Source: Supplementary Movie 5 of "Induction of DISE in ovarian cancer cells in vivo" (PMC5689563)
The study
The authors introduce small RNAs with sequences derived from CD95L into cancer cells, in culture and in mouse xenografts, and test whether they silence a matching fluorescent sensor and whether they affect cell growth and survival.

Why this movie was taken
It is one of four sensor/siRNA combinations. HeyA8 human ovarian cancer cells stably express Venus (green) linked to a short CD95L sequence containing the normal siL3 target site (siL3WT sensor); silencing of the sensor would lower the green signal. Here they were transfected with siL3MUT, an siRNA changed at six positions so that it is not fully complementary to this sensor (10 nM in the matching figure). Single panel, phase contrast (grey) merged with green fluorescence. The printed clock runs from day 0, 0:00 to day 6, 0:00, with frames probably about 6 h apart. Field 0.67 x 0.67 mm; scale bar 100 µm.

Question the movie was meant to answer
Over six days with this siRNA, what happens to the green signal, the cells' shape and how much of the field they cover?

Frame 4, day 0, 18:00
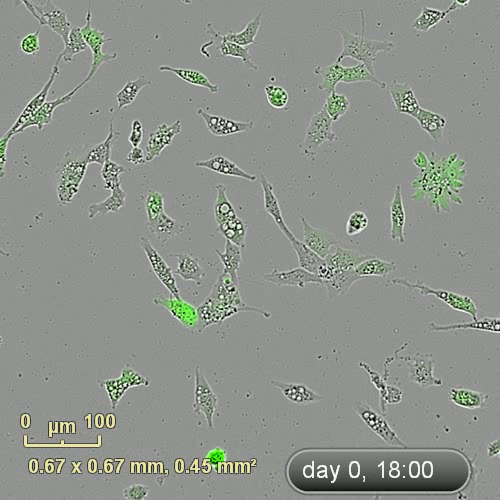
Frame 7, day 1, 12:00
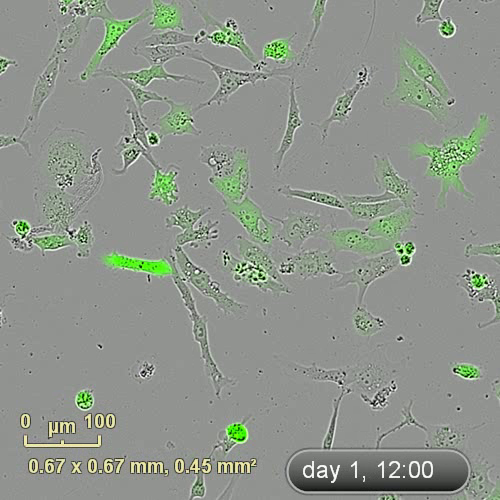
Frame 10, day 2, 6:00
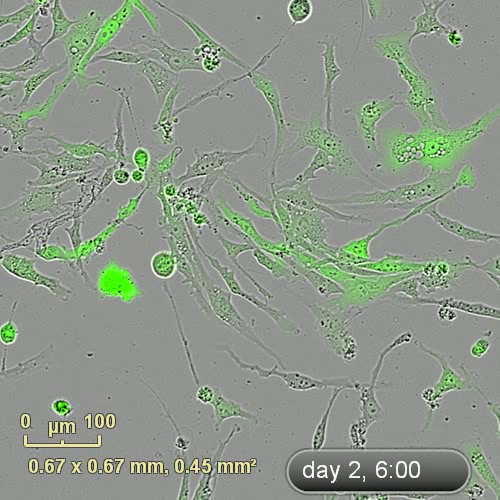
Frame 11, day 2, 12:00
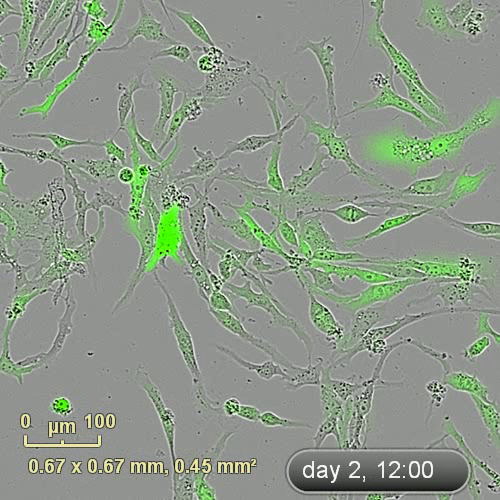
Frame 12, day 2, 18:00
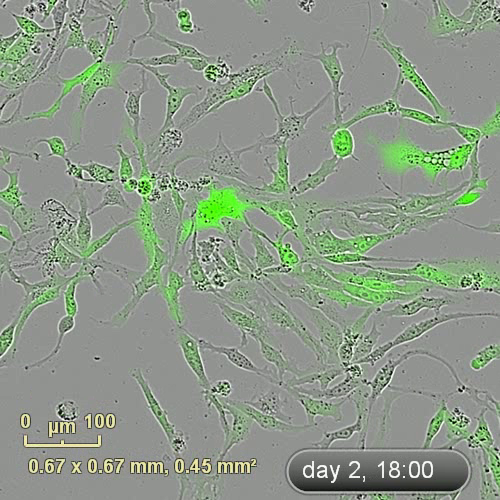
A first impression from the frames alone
One cell rounds into a lobed body, respreads as a single giant cell, and is followed for four more days with no division while keeping very high Venus. Seen: the elongated bright cell becomes a notched, lobed round body at frame 9. It respreads as one broad cell at frame 10 and can be followed as one motile cell to frame 25. By rough measurement the rounded body is nearly 40 µm wide, against about 30 µm for a smooth sphere nearby at frame 10. That would mean roughly twice the volume, although bright fluorescence may exaggerate its edge. Inference: the several lobes could be a multipolar or failed cytokinesis that left a polyploid, arrested cell, in which Venus builds up because division no longer dilutes it. Simple detachment, or a cell that was already polyploid, also fits.

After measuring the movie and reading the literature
One bright cancer cell rounds, respreads, stays single
In a dish of growing ovarian cancer cells, one unusually bright green cell briefly balls up into a lumpy shape, flattens again as a single large cell and is not seen to divide over the next four days, and the movie cannot tell a rare failed division from a brief loosening from the dish.

This is one cell in one movie, and the tests that would decide its story (a nuclear marker, DNA content, frames every few minutes, a reagent-only culture) cannot be run on this file.

What the first reader saw is there. A very bright Venus-positive HeyA8 cell, spindle-shaped at frames 5-8, becomes a compact notched body at frame 9 and six hours later is one broad flat cell. It can be followed as one bright motile cell to frame 25. The lobed body is 39 x 33 µm by a generous green contour, 34 x 27 µm by a strict one and about 36 x 31 µm in phase. A nearby smooth sphere is 27-29 µm, but another in Movie 7 reached about 34 µm, so doubled volume is not secure.

No division was seen: bright area never halves for good and no equally bright sister appears. Against this, area dips at frame 22, and at frame 17 the cell is drawn into two lobes before becoming compact again. The control is weak: of five other rounded cells, all flattened within 6 h, yet a sister pair could not be assigned for any. Only this cell's brightness makes a missed sister unlikely.

The cause is open. A failed division (about 40%) and brief detachment with blebbing (about 38%) are nearly equal. The outline is knobbly, unlike the five smooth spheres, and no chromosomes are visible. A lobed bright body in Movie 8 was not seen to respread, so lobes alone do not show mitosis, still less multipolar mitosis. Nuclei are hidden by near-saturated green.

The idea that Venus builds up because division stopped is not supported. The cell was already brightening before it rounded, from 186 bright pixels at frame 4 to 588 at frame 7, the population brightens too, and saturation hides later change.

Movies 6 and 7 lose their green and cannot test the sequence; Movie 8 can, and none was seen.

The paper reports only that these cells stay green and reach confluence. Its Figure 3D shows this final field, with this cell in it, without comment; Figure 4 and the supplement add no single-cell history. Spontaneous cytokinesis failure at 0.3-0.4% is reported in other untreated cancer lines, and ovarian giant cells have been filmed with nuclear markers. What remains is a real event of low interest whose mechanism is untested.

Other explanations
1) Brief detachment, contraction or blebbing without mitosis, then reattachment; about 38%. For: knobbly outline, isolated cell on bare plastic, retraction spikes at f7-8, no plate; lobed body in Movie 8 f18. Against: returns within 6 h larger and flat, which either reading allows.
2) Already large or polyploid and non-cycling, rounding incidental; about 13%. For: about 80 µm long and brightest at f8; a second bright, vacuolated cell in the field also stays single without this rounding. Against: no nuclear measure.
3) Identity swap or an unseen division; about 6%. For: 6 h gaps, contacts at f15-18, two lobes at f17, 0 of 5 pairs assignable in the control. Against: no lasting halving, no equally bright sister.
4) Fusion with a neighbour; about 3%. For: area rises after f10. Against: isolated at f9-10.
Display saturation inflates the green outline and hides nuclei, but the phase halo at f9 shows the rounding is real.

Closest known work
Nearest opened: PMC6721694 (keyword passages). Same: spontaneous cytokinesis failure in untreated cancer cells followed by long imaging (0.3% in MGC-803, 0.4% in MCF-7). Differs: other lines, mainly heat stress, and many of the resulting polyploid cells later divided. 
PMC9957731 (opened, keyword passages): giant polyploid cells forming in ovarian carcinoma organoids, including karyokinesis without cytokinesis, with nuclear and membrane reporters.
Abstract only: PMC4137091 and PMC3858113 (ovarian giant cells); PMC5923373 (giant cells dormant but viable); PMC13325660 (spontaneous multipolar mitosis).
Left as new: one unmarked HeyA8 cell after siL3MUT, with mechanism unknown.

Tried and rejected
Nuclei by local normalisation: only granules visible. Hough sphere count: found 0 in the main movie although spheres are obvious, so it failed its control and its counts are ignored; the 34 µm value is one visually confirmed sphere. Sister-pair control: 0 of 5 pairs assignable, so an earlier impression of pairs from a check is withdrawn. Dilution by integrated Venus: near-saturation prevents it. Venus build-up caused by arrest after f9: brightness rose beforehand, and cells generally brighten (median 2.0 at f1, 5.6 at f9, 25.7 at f25). A claimed similarity to arrested cells of Movie 8: dropped, those cells were not counted or tracked.

